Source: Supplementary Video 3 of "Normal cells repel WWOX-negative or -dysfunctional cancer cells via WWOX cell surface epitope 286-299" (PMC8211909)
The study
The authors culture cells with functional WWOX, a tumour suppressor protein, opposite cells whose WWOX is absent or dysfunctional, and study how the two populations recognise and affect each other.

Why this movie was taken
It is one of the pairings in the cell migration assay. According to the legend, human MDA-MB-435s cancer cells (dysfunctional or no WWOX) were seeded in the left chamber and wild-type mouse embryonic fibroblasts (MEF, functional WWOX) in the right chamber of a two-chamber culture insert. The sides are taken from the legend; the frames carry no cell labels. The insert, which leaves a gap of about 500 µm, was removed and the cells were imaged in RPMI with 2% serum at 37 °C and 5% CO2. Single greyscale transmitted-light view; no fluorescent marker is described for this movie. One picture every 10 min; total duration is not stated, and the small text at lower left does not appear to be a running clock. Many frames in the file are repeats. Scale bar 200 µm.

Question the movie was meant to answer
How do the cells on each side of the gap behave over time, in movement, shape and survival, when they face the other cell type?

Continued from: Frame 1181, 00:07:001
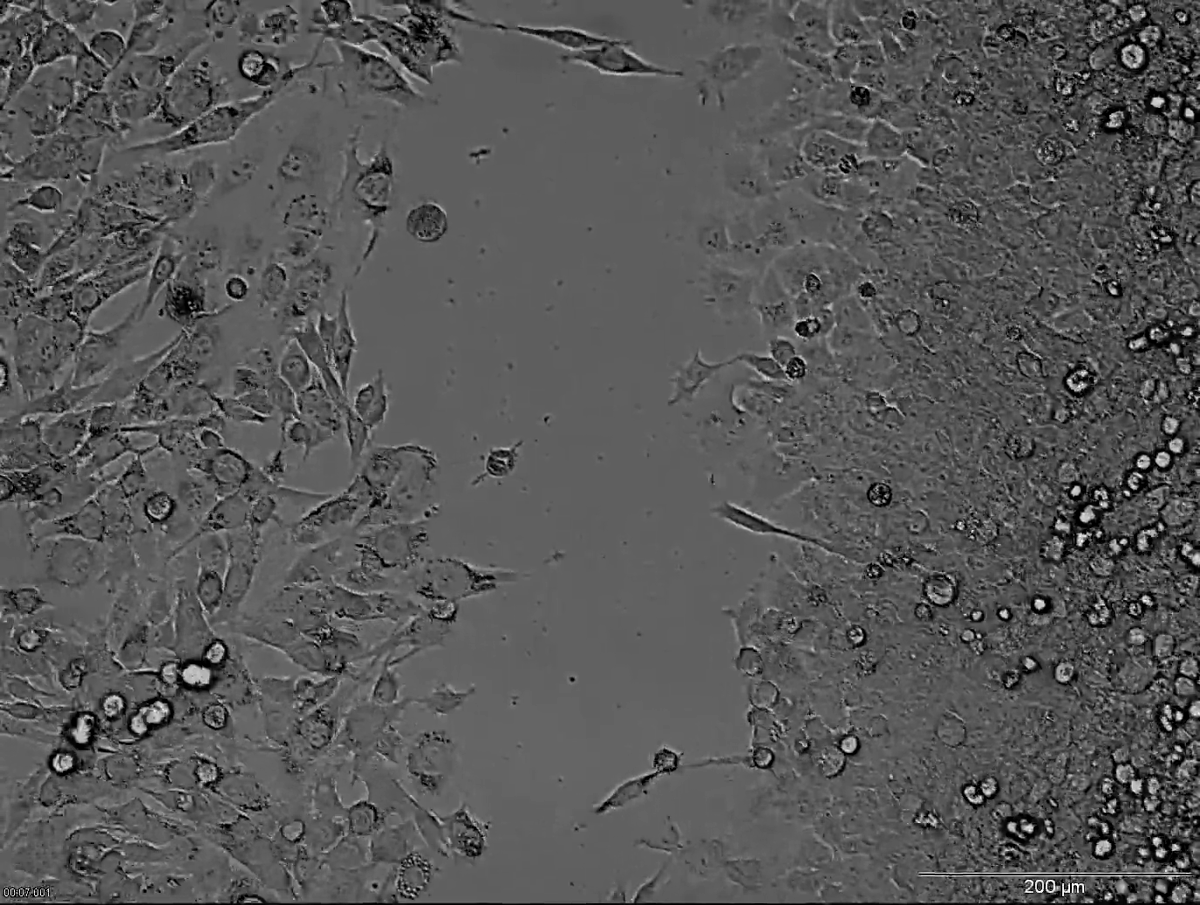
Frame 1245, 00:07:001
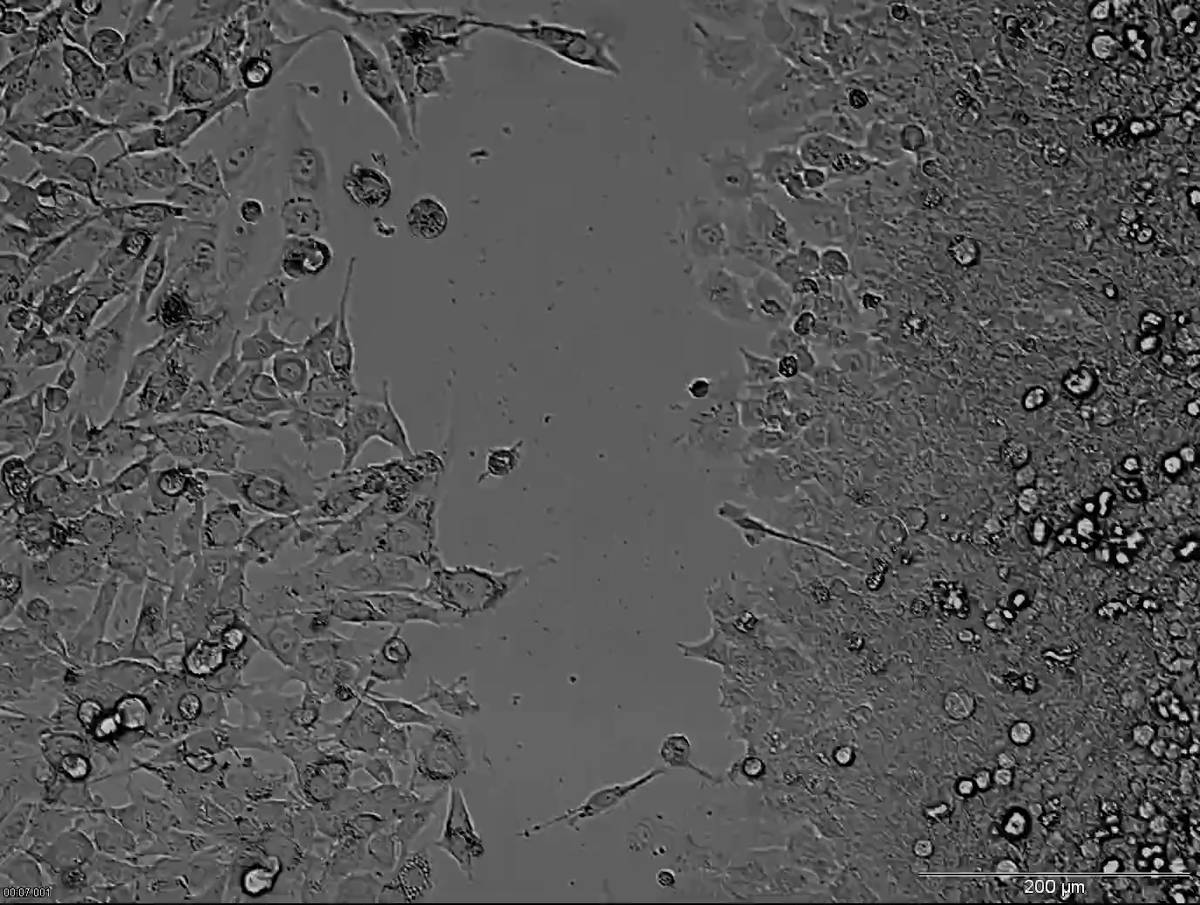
The lower contact persists, but both cells behave as if under tension rather than pushing across. The spindle, still apparently MDA-MB-435s, moves its body about 20-30 µm back and stays joined to the rounded MEF by a thin strand. The MEF's tail toward its own sheet thins and snaps, leaving a short, fan-like stump on the cell, which enlarges again; this weakens my early-death reading.

A second contact probably occurs at the top. The upper spindle's tip reaches the spiky margin of the facing MEF, draws back about 15 µm, then abruptly shortens by about 40 µm more within half an hour. That sequence fits repulsion on contact, though lost adhesion could also explain it. The MEF stays spread, so a touch does not always make a MEF round.

The star-shaped mid-edge MEF condenses into a small dark body with no cancer cell nearby and stays so, probably dying. MEFs below it spread gapward 25-40 µm, and other edge spheres give way to pairs, so the sheet can still advance and divide.

Two upper MDA-MB-435s cells round up. The one nearer the gap does so late, with fragments beside it, suggesting injury or death more than mitosis. Their main front hardly moves, and a leader's process extends then shortens.

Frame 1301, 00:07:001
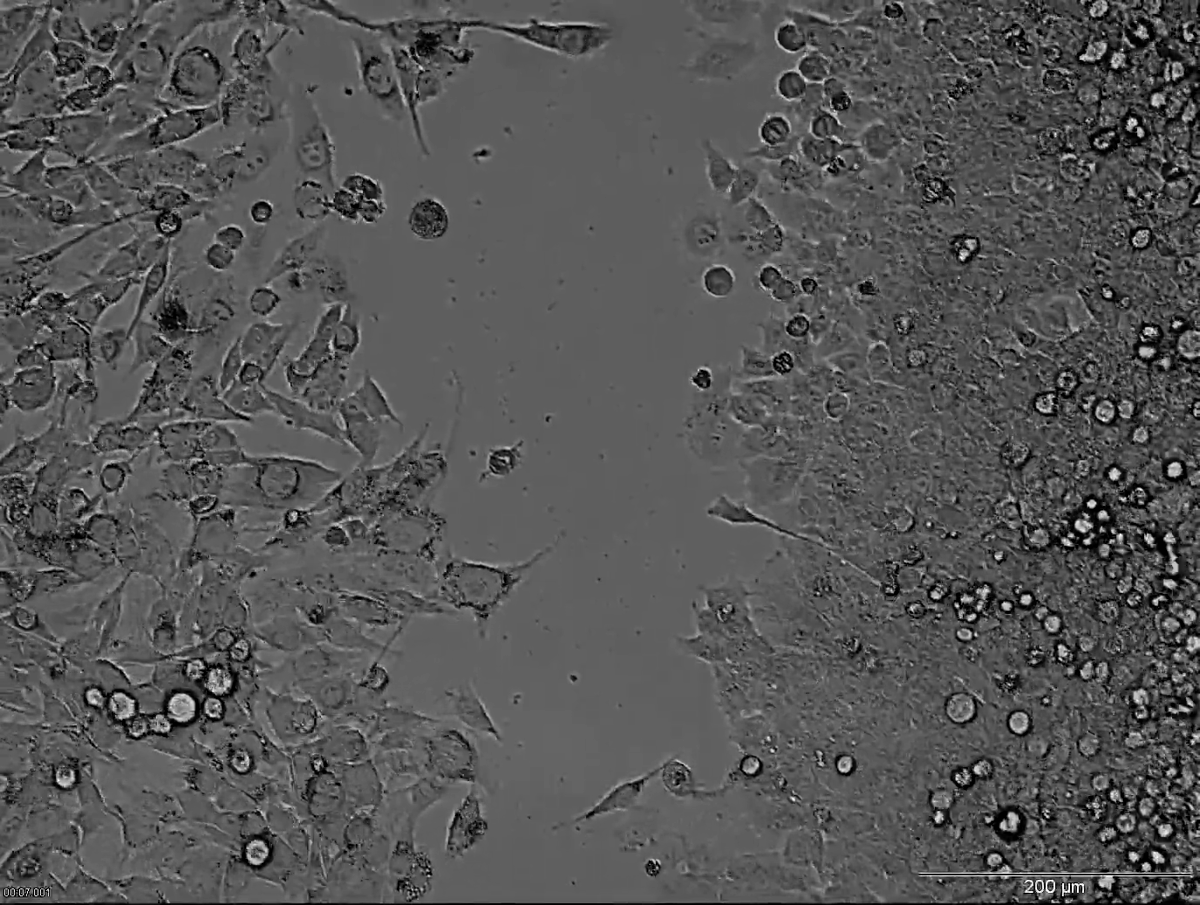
The MEFs go through a wave of division along their upper edge, while the gap stays open. Spread cells there round into smooth spheres, though no cancer cell touches them. They do so one after another rather than all at once, and some show a bar across the middle, probably a metaphase plate or cleavage furrow. Within roughly 40-90 minutes at least four spheres become touching pairs, and the earliest pairs already spread as two pointed neighbours. In other adherent cells, entry into mitosis dismantles focal adhesions through CDK1-cyclin B1 (PMC9106588), so the lost lamellae need no separate stress. Several spheres have not yet divided, so their fate is still open.

At the contact site, the rounded MEF flattens somewhat and keeps its process, which further weakens early death. The MDA-MB-435s spindle draws in its trailing process and moves its body about 15-20 µm back toward the MEF, as if tension were being relieved. The upper spindle barely moves.

Among the cancer cells, the rounded cell near the gap breaks into a cluster of spheres, supporting apoptosis-like death. Elsewhere a round cell becomes a likely daughter pair, so death and division coexist. A lower front cell rounds, then partly re-elongates. Bright rounded cells accumulate deep within both populations, where their fate is harder to see.

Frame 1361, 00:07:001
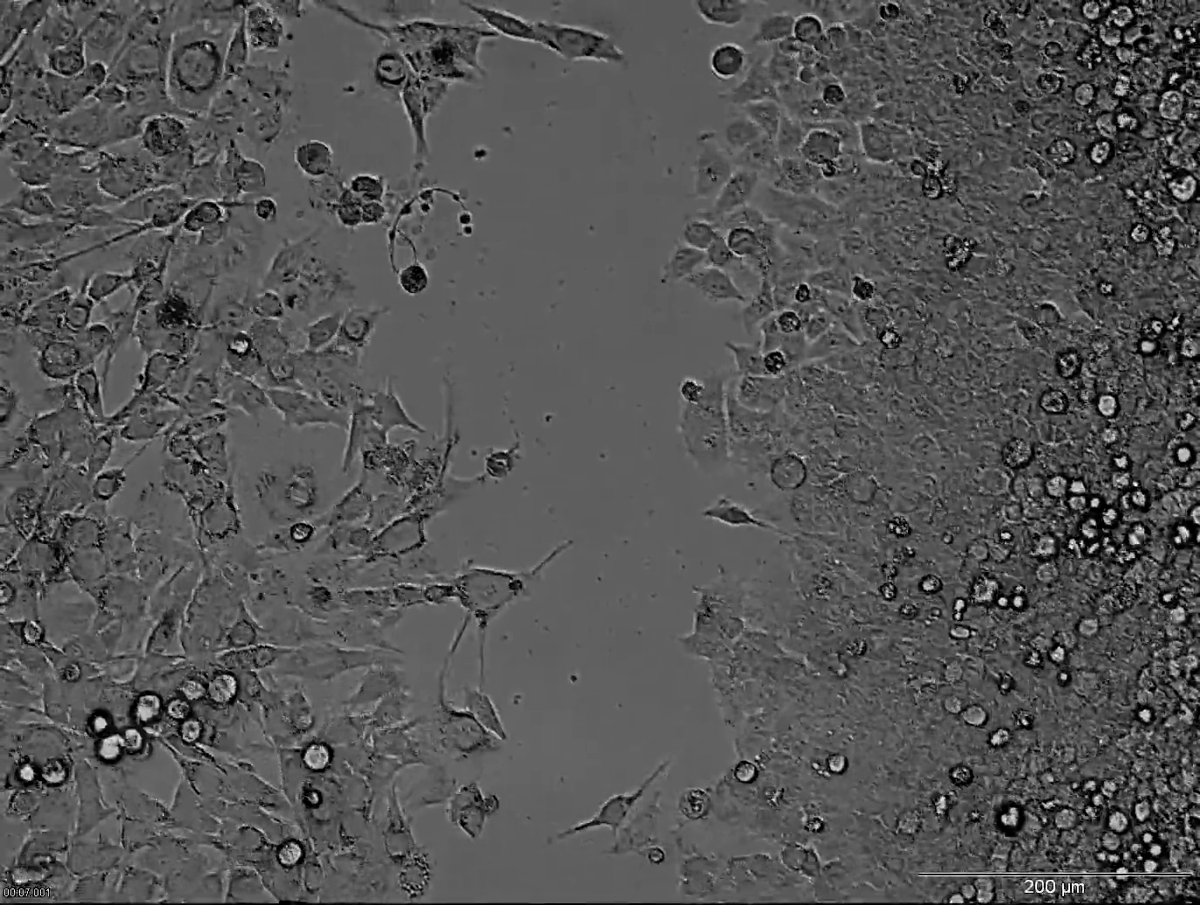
The upper MDA-MB-435s loner dies by what looks like apoptosis, settling the earlier question of mitosis or arrest. Its round, granular body breaks into blebs within about half an hour, then throws out beaded strings and loose spheres, leaving a small dark remnant. In other cells, caspase-driven actomyosin contraction blebs the membrane and beaded protrusions shed apoptotic bodies. No MEF touches it.

The MEFs complete their wave of division along the upper edge. At least five of the remaining spheres turn into pairs, some through a barred or lemon-shaped stage, and the daughters respread into pointed or polygonal cells that refill the margin. New spheres appear above as others flatten. Mitosis therefore explains most of the earlier rounding, and division as well as crawling supplies the MEF front even in 2% serum.

The heterotypic contact appears to break. The spindle's tip slides past the MEF, which ends round and granular, without its fan-like process, some 20-25 µm from the spindle. The spindle survives and keeps both processes, so contact has not visibly harmed it.

Behind the MDA-MB-435s front, one spindle loses polarity and spreads very thin. At the front, a star-shaped cell links to neighbours below by long processes, with little forward gain.

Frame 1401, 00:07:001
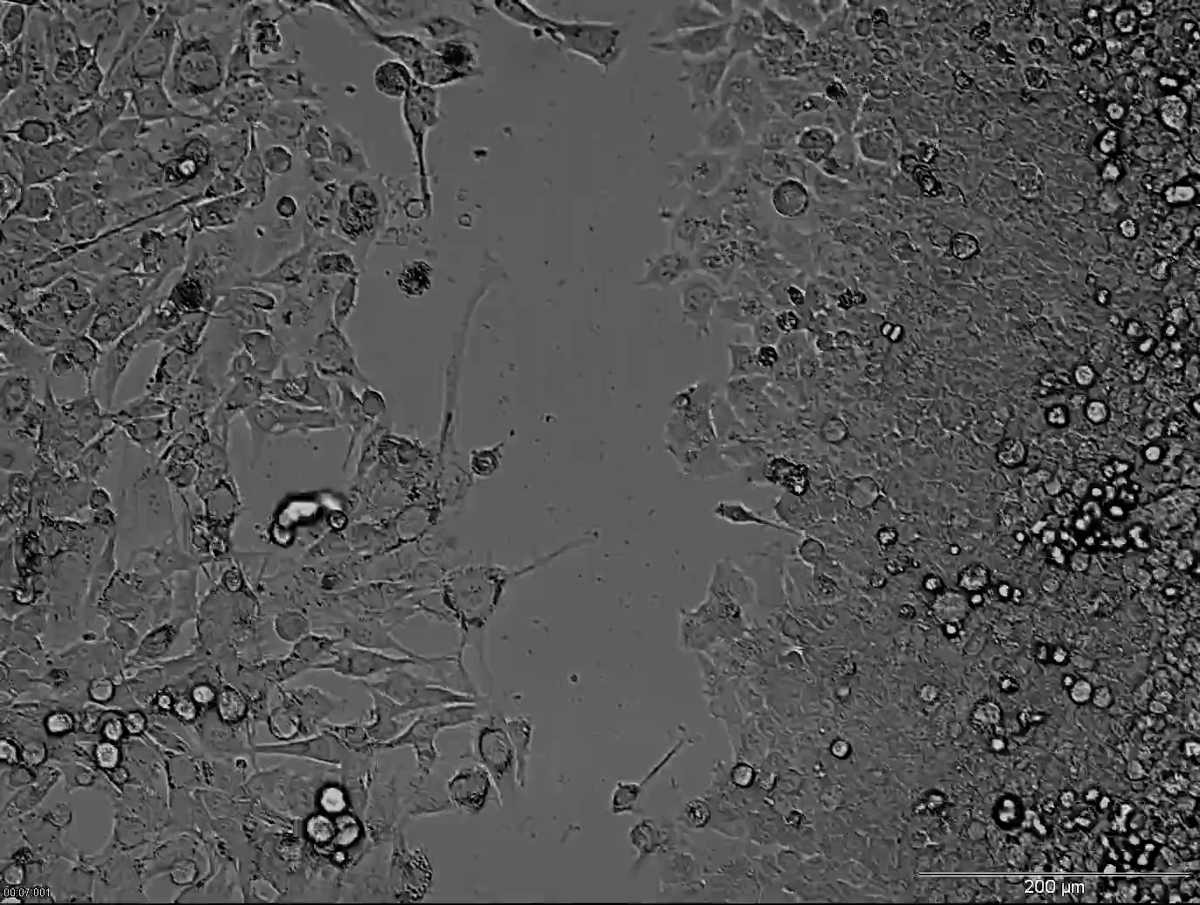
The MEFs continue to divide and spread at their upper edge, while MDA-MB-435s cells stretch and retract without crossing. Two more spheres at the top become pairs before respreading into pointed lamellae, and the edge there gains about 20-25 µm; lower down, gains are small. An apparent break in the recording, probably of two hours or more, falls late in this interval, so changes that look sudden there may have been gradual.

After that break, one MDA-MB-435s front cell has extended its thin process to roughly 150 µm, tipped by a faint lamella. It runs along the front toward the dying loner's remains, so open substrate probably guides it more than the MEFs do. The lower spindle has lost its trailing process and compacted around one process still pointing toward the MEFs. Rear release would fit, but without clear body advance, failing adhesion is equally possible.

Behind the front, the thinly spread cell contracts to one side, opening a hole roughly 70 µm wide. A bright clump is later present where it had gathered: either that cell peeled off or floating cells settled there. The dead loner's beaded strings vanish early, leaving granular debris. No new heterotypic contact is resolved.

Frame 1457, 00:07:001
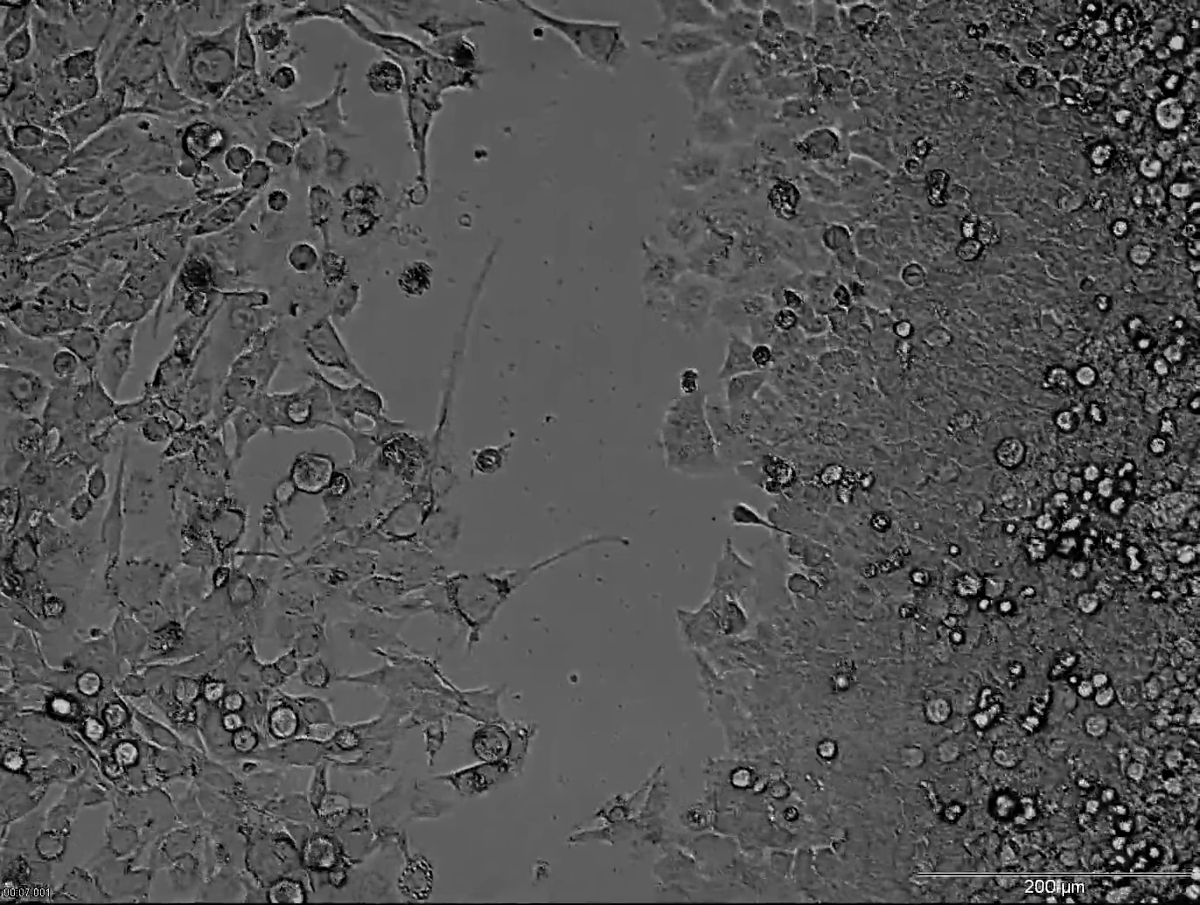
The MDA-MB-435s cells remain mobile but do not turn reach into crossing. The bright clump at the hole proves to be a cell that peeled off rather than settled floaters: it flattens briefly with a trailing process, then alternates between round and oval, apparently failing to rebuild stable adhesions. A lower front cell shoots a thin process about 100 µm into the gap, then quickly loses it. The star-shaped front cell does better, lengthening its process by roughly 20 µm toward the MEFs, still about 70 µm short.

Heterotypic contact probably resumes at the lower site. The compact spindle meets the round cell beside it, and together they give way to a spread, star-shaped body or pair next to the MEF edge. Respreading argues against both dying, though I can no longer separate their identities.

The MEF edge gains little. A smooth round MEF behind it turns granular, making ordinary mitosis unlikely, and a dense body persists beside one leader, which stays spread.

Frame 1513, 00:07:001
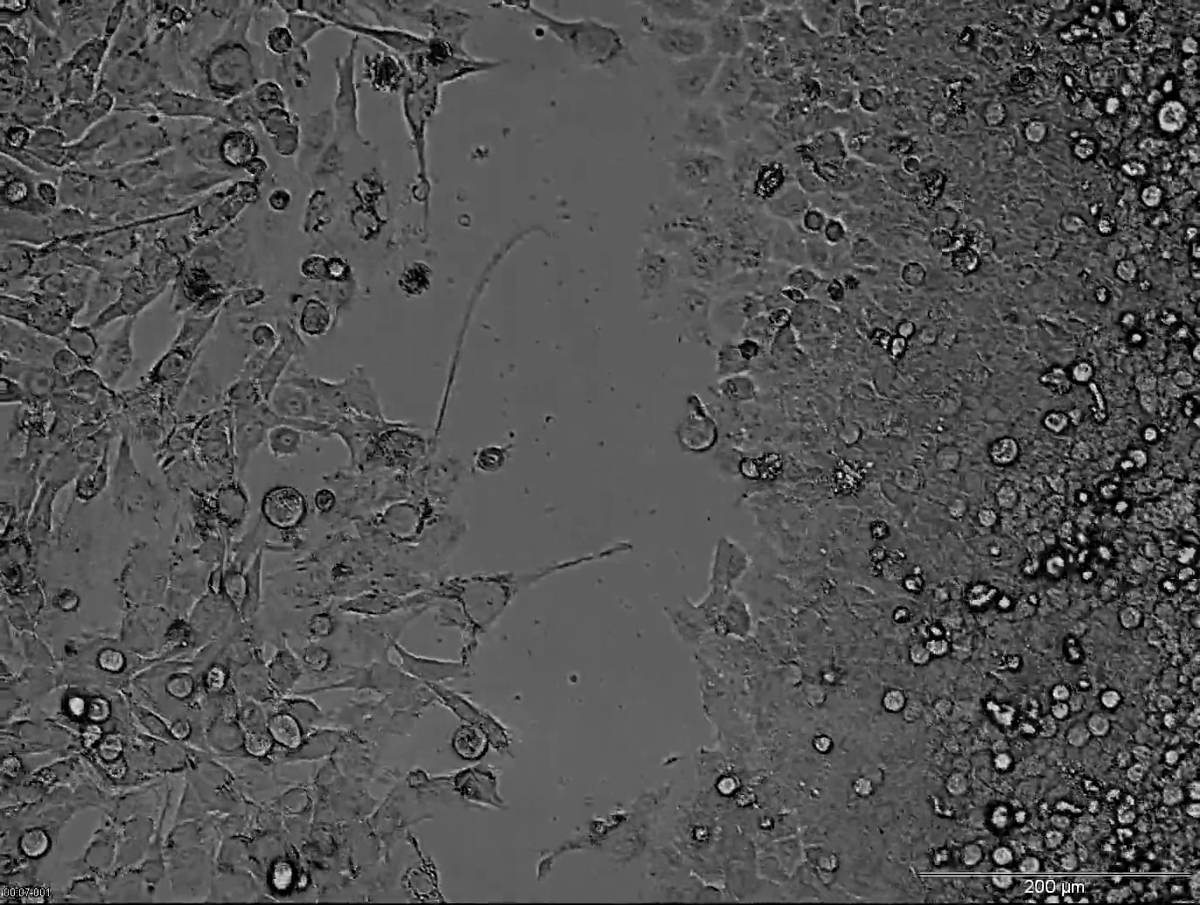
The MEFs lose hold at an exposed part of their middle edge, without a visible touch from any cancer cell. The leader that stayed spread last time contracts away from the sheet early, becomes a sphere with the dense body apparently attached on top, and stays round. The tailed MEF below it vanishes and the edge there recedes by nearly 30 µm. Mitotic rounding could explain the sphere, but it gives no pair in this interval, and failed adhesion better fits the loss of both.

The MDA-MB-435s cells still reach more than they travel. The long process, which had run along the front, grows by nearly 20 µm and begins to bend, bringing its tip only about 10-15 µm nearer the MEFs, so open substrate could still be its main guide. The star-shaped cell's process gains almost nothing, and the lower front withdraws about 20 µm. Near the upper front, a round granular cell turns spiky late, probably dying.

At the contact site, the spread body stays beside the MEFs but elongates back toward the cancer side. That keeps contact likely and argues against rapid killing.

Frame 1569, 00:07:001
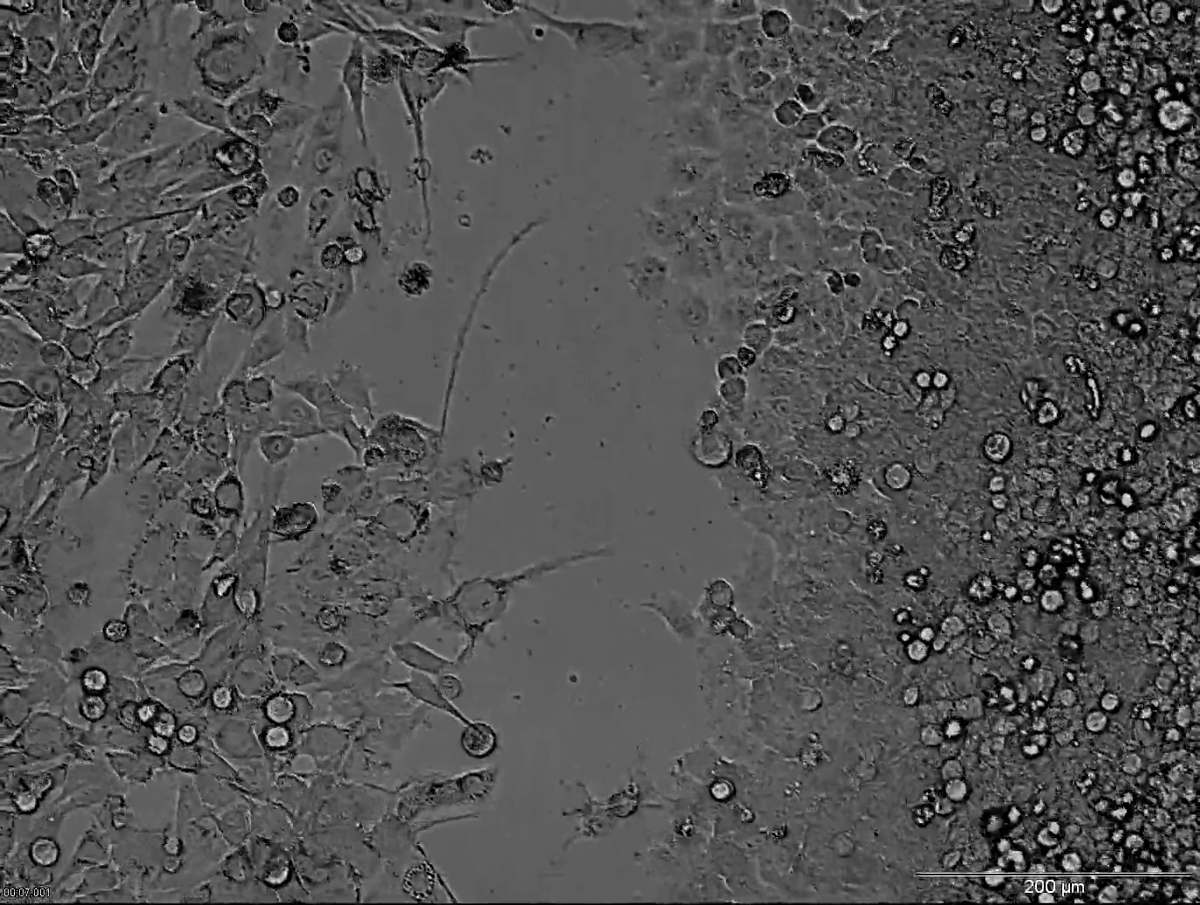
Cells on both sides lose spread area in places, and the gap stays open. At the lower site, the spread body of uncertain identity draws in its broad process early and collapses into a small centre with thin, branching arms, probably retraction fibres still anchored as the cell contracts. An arm still points toward the MEFs, but contact is no longer clear, and the collapse leaves injury open.

At the middle edge, two angular MEFs become a cluster of small round cells with a fan-like lamella left gapward; division, which produced such clusters elsewhere on this edge, and failed adhesion both fit. The spherical leader stays round without dividing, too long for the mitoses seen higher up, and other edge MEFs round beside it, without visible cancer-cell contact.

The MDA-MB-435s processes diverge. The long one bends toward the MEFs early, its tip moving about 25 µm closer, then holds still; with its body still behind, this weakens the idea that it simply follows the front. The star-shaped cell's process shortens by about 15-20 µm. Behind the front, a large sphere abruptly shrinks into a dark, irregular oval, probably injured or dying. Deeper in, an oval cell gives way to a round pair, probably daughters.

